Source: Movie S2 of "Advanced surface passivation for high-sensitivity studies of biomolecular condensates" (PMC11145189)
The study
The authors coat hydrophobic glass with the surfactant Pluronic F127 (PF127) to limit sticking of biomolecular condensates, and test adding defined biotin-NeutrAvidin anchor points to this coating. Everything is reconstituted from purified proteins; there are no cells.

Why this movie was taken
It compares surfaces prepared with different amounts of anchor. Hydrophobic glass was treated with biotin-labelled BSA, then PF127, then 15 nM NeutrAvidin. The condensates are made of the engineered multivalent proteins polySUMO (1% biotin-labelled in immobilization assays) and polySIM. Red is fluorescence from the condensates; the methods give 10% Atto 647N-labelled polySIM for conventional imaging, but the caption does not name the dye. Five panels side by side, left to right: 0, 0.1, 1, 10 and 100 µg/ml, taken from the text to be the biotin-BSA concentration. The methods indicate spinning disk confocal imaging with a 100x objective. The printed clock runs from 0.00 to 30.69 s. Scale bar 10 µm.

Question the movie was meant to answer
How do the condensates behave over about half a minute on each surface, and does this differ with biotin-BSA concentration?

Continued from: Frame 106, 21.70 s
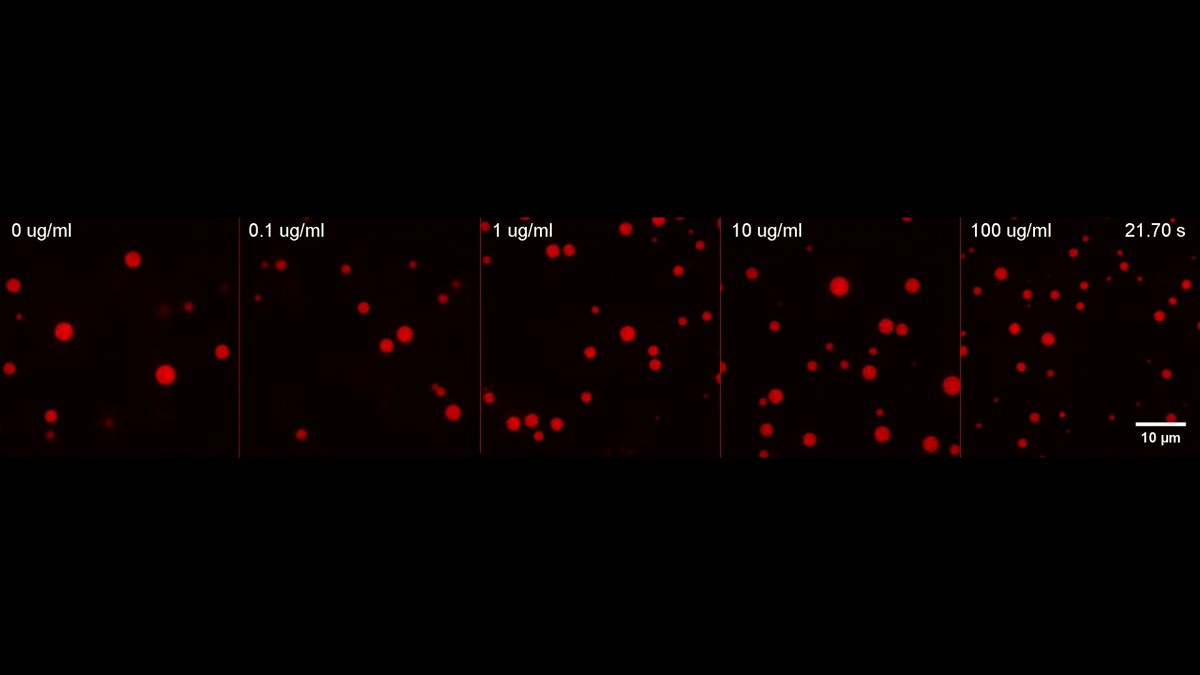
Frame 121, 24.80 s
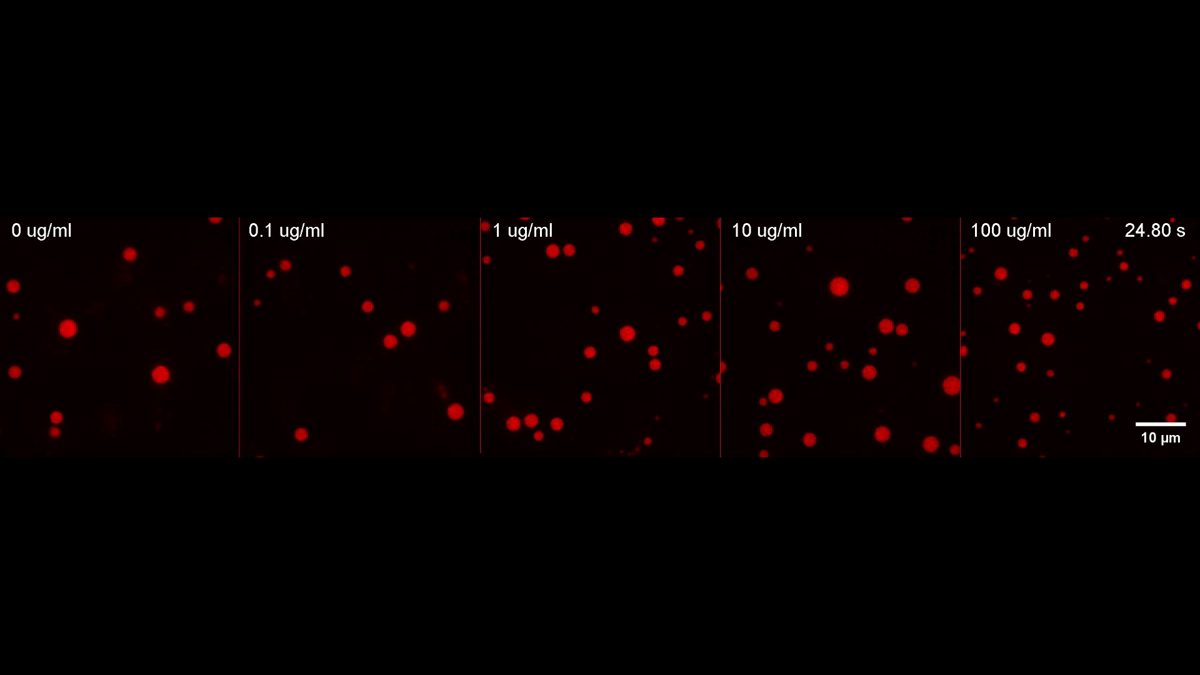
The untethered condensates keep wandering, and two of them now look less like chance neighbours. At 0.1 µg/ml, the small, nearly touching pair turns by tens of degrees yet keeps its centres about 1.1–1.7 µm apart; one member dims at 22.3 s, both are bright with overlapping outlines by 24.2 s, and both then fade together while still resolving as two spots. Free droplets this small should drift micrometres apart within several seconds, so they are probably stuck and tumbling as a doublet, although the focal slice cannot prove contact. Failure to merge so far need not mean a barrier: in Movie S1 two larger polySUMO–polySIM droplets take about a minute after touching to become round, so slow fusion is normal for this material.

The two larger droplets there separate to about 4.7 µm and return to about 4.4 µm; the smaller narrows until about 24 s, then recovers, again favouring height change. Without biotin-BSA, the two largest shift about 1 µm toward each other while others take different directions, and small droplets fade and return.

At 1 µg/ml, the linked row returns to focus near the lower edge as a curved chain. At 10 µg/ml, the free droplet keeps jittering until about 24.5 s and then fades out of focus, never captured. All the anchored droplets stay held.

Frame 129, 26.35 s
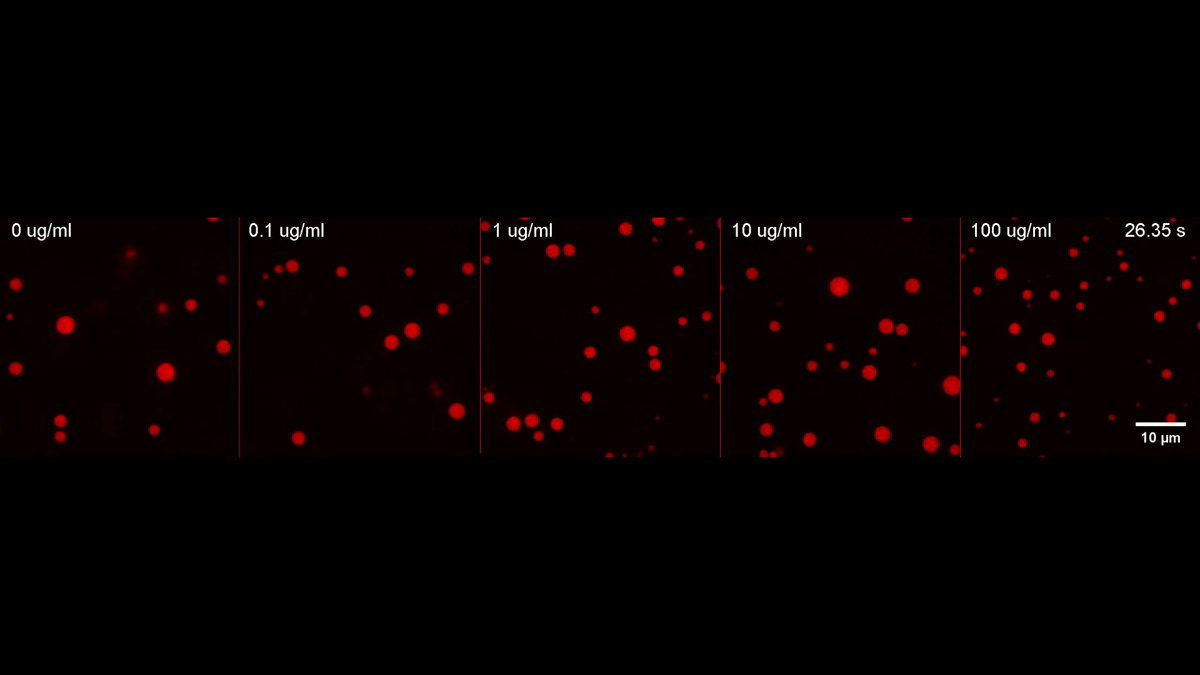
Without anchors, droplets of similar size still move vertically in opposite directions at once. At 0 µg/ml, one droplet near the upper edge fades from sharp to a faint blur and another dims, while one near the lower edge sharpens from a faint blur to full brightness by 26.0 s. A focus shift would not produce both.

Proximity is not capturing neighbours either. A pair about 2–2.5 µm wide opens from roughly 2.8 to 3.5 µm between centres, then closes to 3.1 µm. The two largest reverse their earlier approach, parting by about 1.4 µm, as expected of random steps.

At 0.1 µg/ml, the two larger neighbours separate again to about 4.8 µm as small droplets come into focus. The suspected doublet stays a faint, elongated blur in which two spots reappear at 26.35 s, still about 1.6 µm apart, which favours their being attached.

At 1 µg/ml, the linked row shifts and dims again. At 10 and 100 µg/ml the anchored droplets stay held, but at the cropped lower edge at 10 µg/ml a bright droplet enters focus by 26.0 s close beside a held one, with a blurred second behind it. It is probably another unbound droplet arriving from solution.

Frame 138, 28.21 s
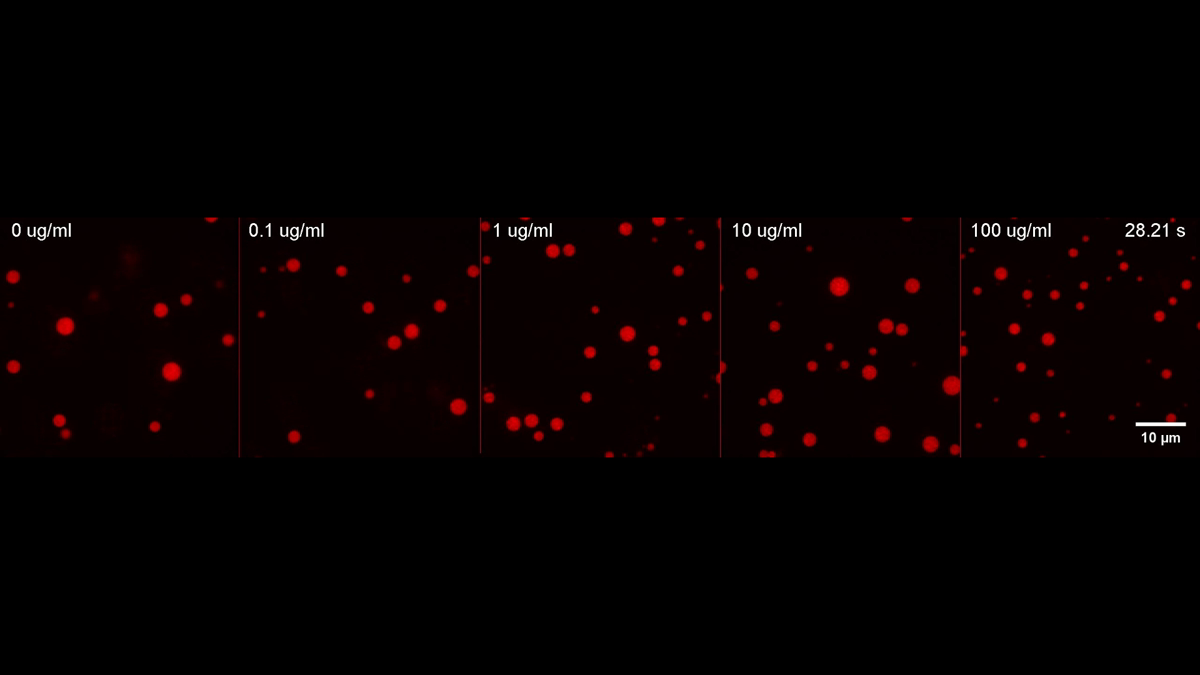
Without anchors, thermal motion brings one condensate back into the optical slice while it carries others away. At 0 µg/ml, the droplet that had dimmed to a blur about 1.9 µm wide becomes sharp and nearly 2.8 µm wide by about 27.3 s. True growth of that size would require roughly three times the volume, yet no droplet merges with it, so it has probably re-exposed its middle to the slice. Nearby, a smaller droplet is clear until about 27.6 s and then fades abruptly, while another narrows from about 2.7 to 2.3 µm. These opposite changes again argue against a shared focus shift.

The close pair near the lower edge turns by roughly 30° but keeps its centres about 3 µm apart, without merging. One of the largest droplets moves about 1.2 µm, so size slows wandering without preventing it.

At 0.1 µg/ml, the two larger neighbours close again to about 4.2 µm, and the suspected doublet blurs until it cannot be tested for adhesion. At 10 µg/ml, the newly arrived droplet settles against the held one at the lower edge, their outlines overlapping while its blurred companion shifts. It may be adhering to its neighbour or to the surface. The main droplets at 1 µg/ml and above remain held.

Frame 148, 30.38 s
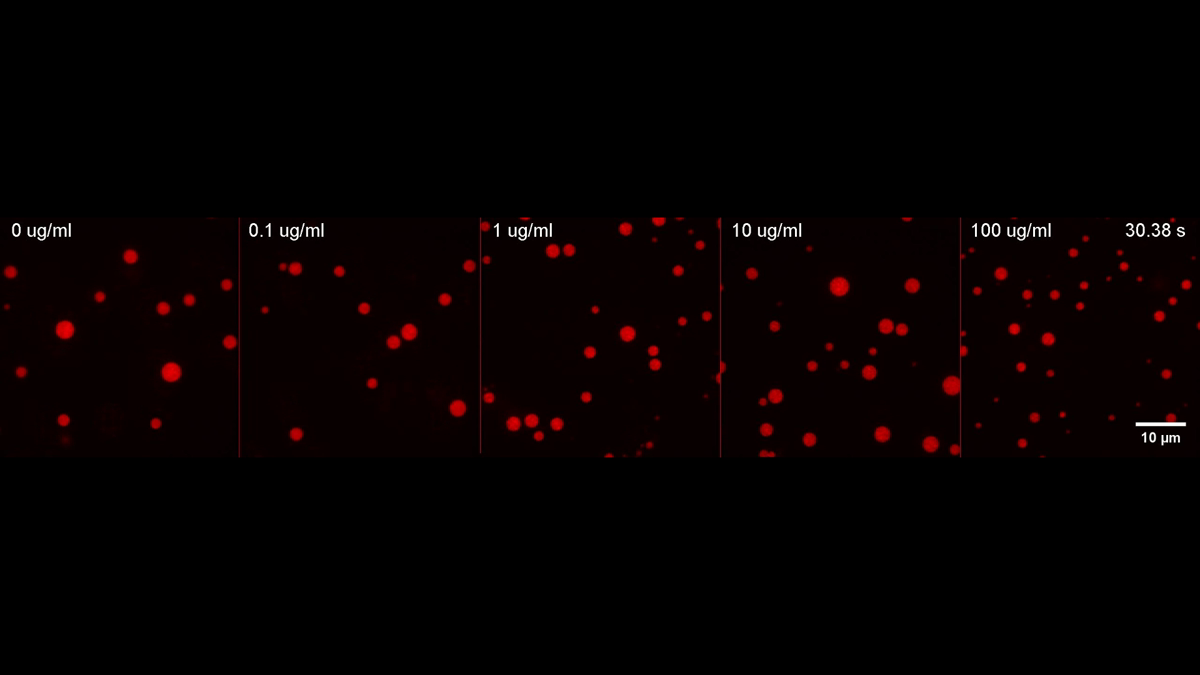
Untethered condensates survive these excursions intact. At 0 µg/ml, a droplet near the upper edge that had faded to a blur around 26 s partly sharpens, dims again by 29.1 s, then returns bright and nearly 3 µm wide by 30.4 s. A second widens to about 2.4 µm by 29.8 s and narrows again, while one near the left edge narrows and recovers on another schedule. Protein cannot plausibly condense and dissolve this fast, so independent height changes remain the best explanation.

The close pair there ends without visible fusion: the smaller member fades by 29.1 s as its partner keeps its width, and a faint blur nearby at the end is probably that droplet. At 0.1 µg/ml, the larger neighbours close to about 3.7 µm but remain distinct.

At 1 µg/ml and above, the main droplets stay held and round, and the newcomer at 10 µg/ml stays against its held neighbour. At 100 µg/ml a faint blur gathers among the held droplets from about 28.5 s, probably a free one still above the focal slice. Across the movie, mobility drops sharply between 0.1 and 1 µg/ml rather than gradually: 0 and 0.1 µg/ml look alike, whereas anchored droplets stay within about 0.1 µm. This suggests, without counting bonds, that only a modest number of tethers suffices.

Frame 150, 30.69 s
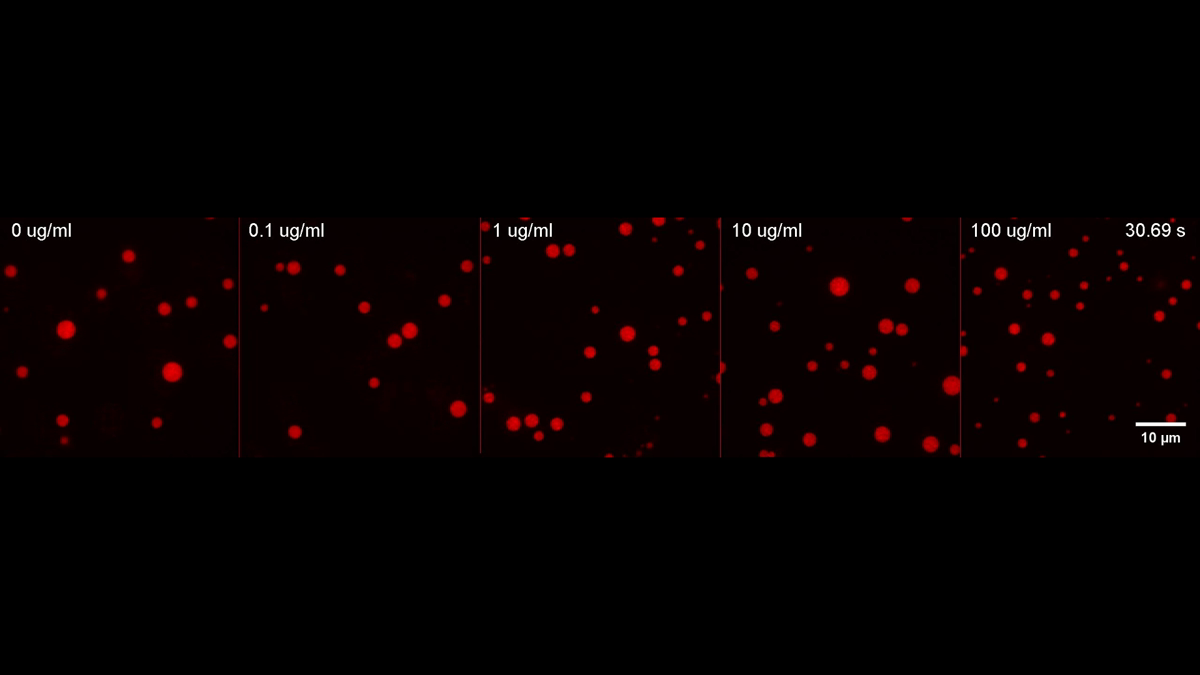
Free condensates take one more set of Brownian steps in this last 0.31 s. Without biotin-BSA, droplets about 2–3 µm wide move roughly 0.2–0.4 µm, one about 0.6 µm, in different directions, while the 4 µm droplets move about 0.2 µm. Stokes–Einstein predicts about 0.5 µm for the smaller ones far from any wall in water, so they diffuse about half as fast as free spheres. Hydrodynamic drag close to a wall slows spheres without any sticking (near-wall diffusion matches Faxén's prediction, PMC11894793), so this fits droplets hovering over the PF127 surface, though a more viscous buffer would act the same way.

The faint blur near the lower edge sharpens into a small droplet beside its larger neighbour. This strengthens the reading that the smaller member of the former pair left focus rather than fused, although its identity was not tracked continuously. At 0.1 µg/ml the two larger neighbours lie about 3.6 µm apart, still separate.

From 1 µg/ml upward, the main droplets stay in place and round, as expected if biotin–NeutrAvidin anchors stop wandering without pulling the droplets flat, though a side view would be needed to exclude some flattening. At 100 µg/ml the blur among them brightens, as a free droplet approaching focus would.

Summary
PolySUMO and polySIM bind through many weak, exchangeable contacts and form protein-rich droplets, already present at 0.00 s. A PF127 brush should keep them off the glass, while biotin-BSA holding NeutrAvidin can capture the biotin on 1% of polySUMO. By 2.17 s the droplets have sorted by anchor dose. At 0 and 0.1 µg/ml they wander sideways in independent directions, apart from one brief shared shift near 10.54 s. Their diffusion is about 0.04–0.2 µm²/s, faster for smaller droplets and roughly half that expected for free spheres in water, as drag near a wall would explain without sticking. They also narrow, fade and return on separate schedules (for example 5.6–6.8, 13.0–13.6 and 26–30.4 s), best explained by height changes through the focal slice rather than dissolution or growth. From 1 µg/ml upward the main droplets keep position to within about 0.1 µm, with size and round outline unchanged, until 30.69 s. Droplets under 1 µm are held too, so weight alone cannot explain the arrest; tethering probably does. No fusion is unambiguously visible.

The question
Condensate behaviour differs clearly with biotin-BSA. At 0 and 0.1 µg/ml droplets are equally mobile; at 1, 10 and 100 µg/ml nearly all are immobile. The exceptions are one linked row of small droplets that moves as a unit at 1 µg/ml, a free droplet passing through focus at 10 µg/ml (19–25 s), another arriving at its lower edge (26 s), and a late blur at 100 µg/ml. The frames at 0.00, 8.06, 18.91, 26.35 and 30.69 s show this together: the two lowest doses rearrange while the others are nearly superimposable. The movie answers the behavioural question clearly for these fields, but the mechanism only partly. It shows one field per dose, no tethers, no control lacking NeutrAvidin and no side view. The transition lies between 0.1 and 1 µg/ml; its exact position and steepness remain unmeasured. In other work, biotinylated tethers likewise stilled FUS condensates while keeping them round, but the densest tether layer made them spread (PMC12262706); no such loss of round outline is seen here at 100 µg/ml.

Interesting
1. Arrest appears between 0.1 and 1 µg/ml, with no intermediate, slowed population among single droplets. One possibility is that a droplet stops once a few anchors engage, after which more change nothing visible. Yet the free droplet at 10 µg/ml jitters for about 5 s without capture, perhaps because it floats above the anchors or carries too little accessible biotin. Moderately confident in the threshold, less in its cause. Test: intermediate doses with labelled NeutrAvidin counted under each droplet, and height-resolved imaging of arriving droplets.

2. Close neighbours do not visibly fuse. At 0.1 µg/ml a small doublet keeps its spacing for at least 7 s while tumbling, and the row at 1 µg/ml keeps gaps of about 2.5 µm, as if strung on an unseen strand. Droplets can merge on this coating: in Movie S1 a pair about 10 and 7 µm wide fuses, taking about a minute to become round. The present movie may simply be too short, or neighbours may lie at different heights. Low confidence in a barrier. Test: push droplets together with optical tweezers, vary salt, and image in three dimensions.

3. Droplets at 100 µg/ml are smaller and more numerous. Early capture may prevent coalescence, or NeutrAvidin may seed condensation; uneven loading is equally possible. Tethering also gathers droplets at one height, whereas free ones drift out of the slice and go uncounted, so part of the difference may be apparent. Low confidence. Test: replicate fields imaged in depth from mixing onward, comparing anchors added before and after droplets form.

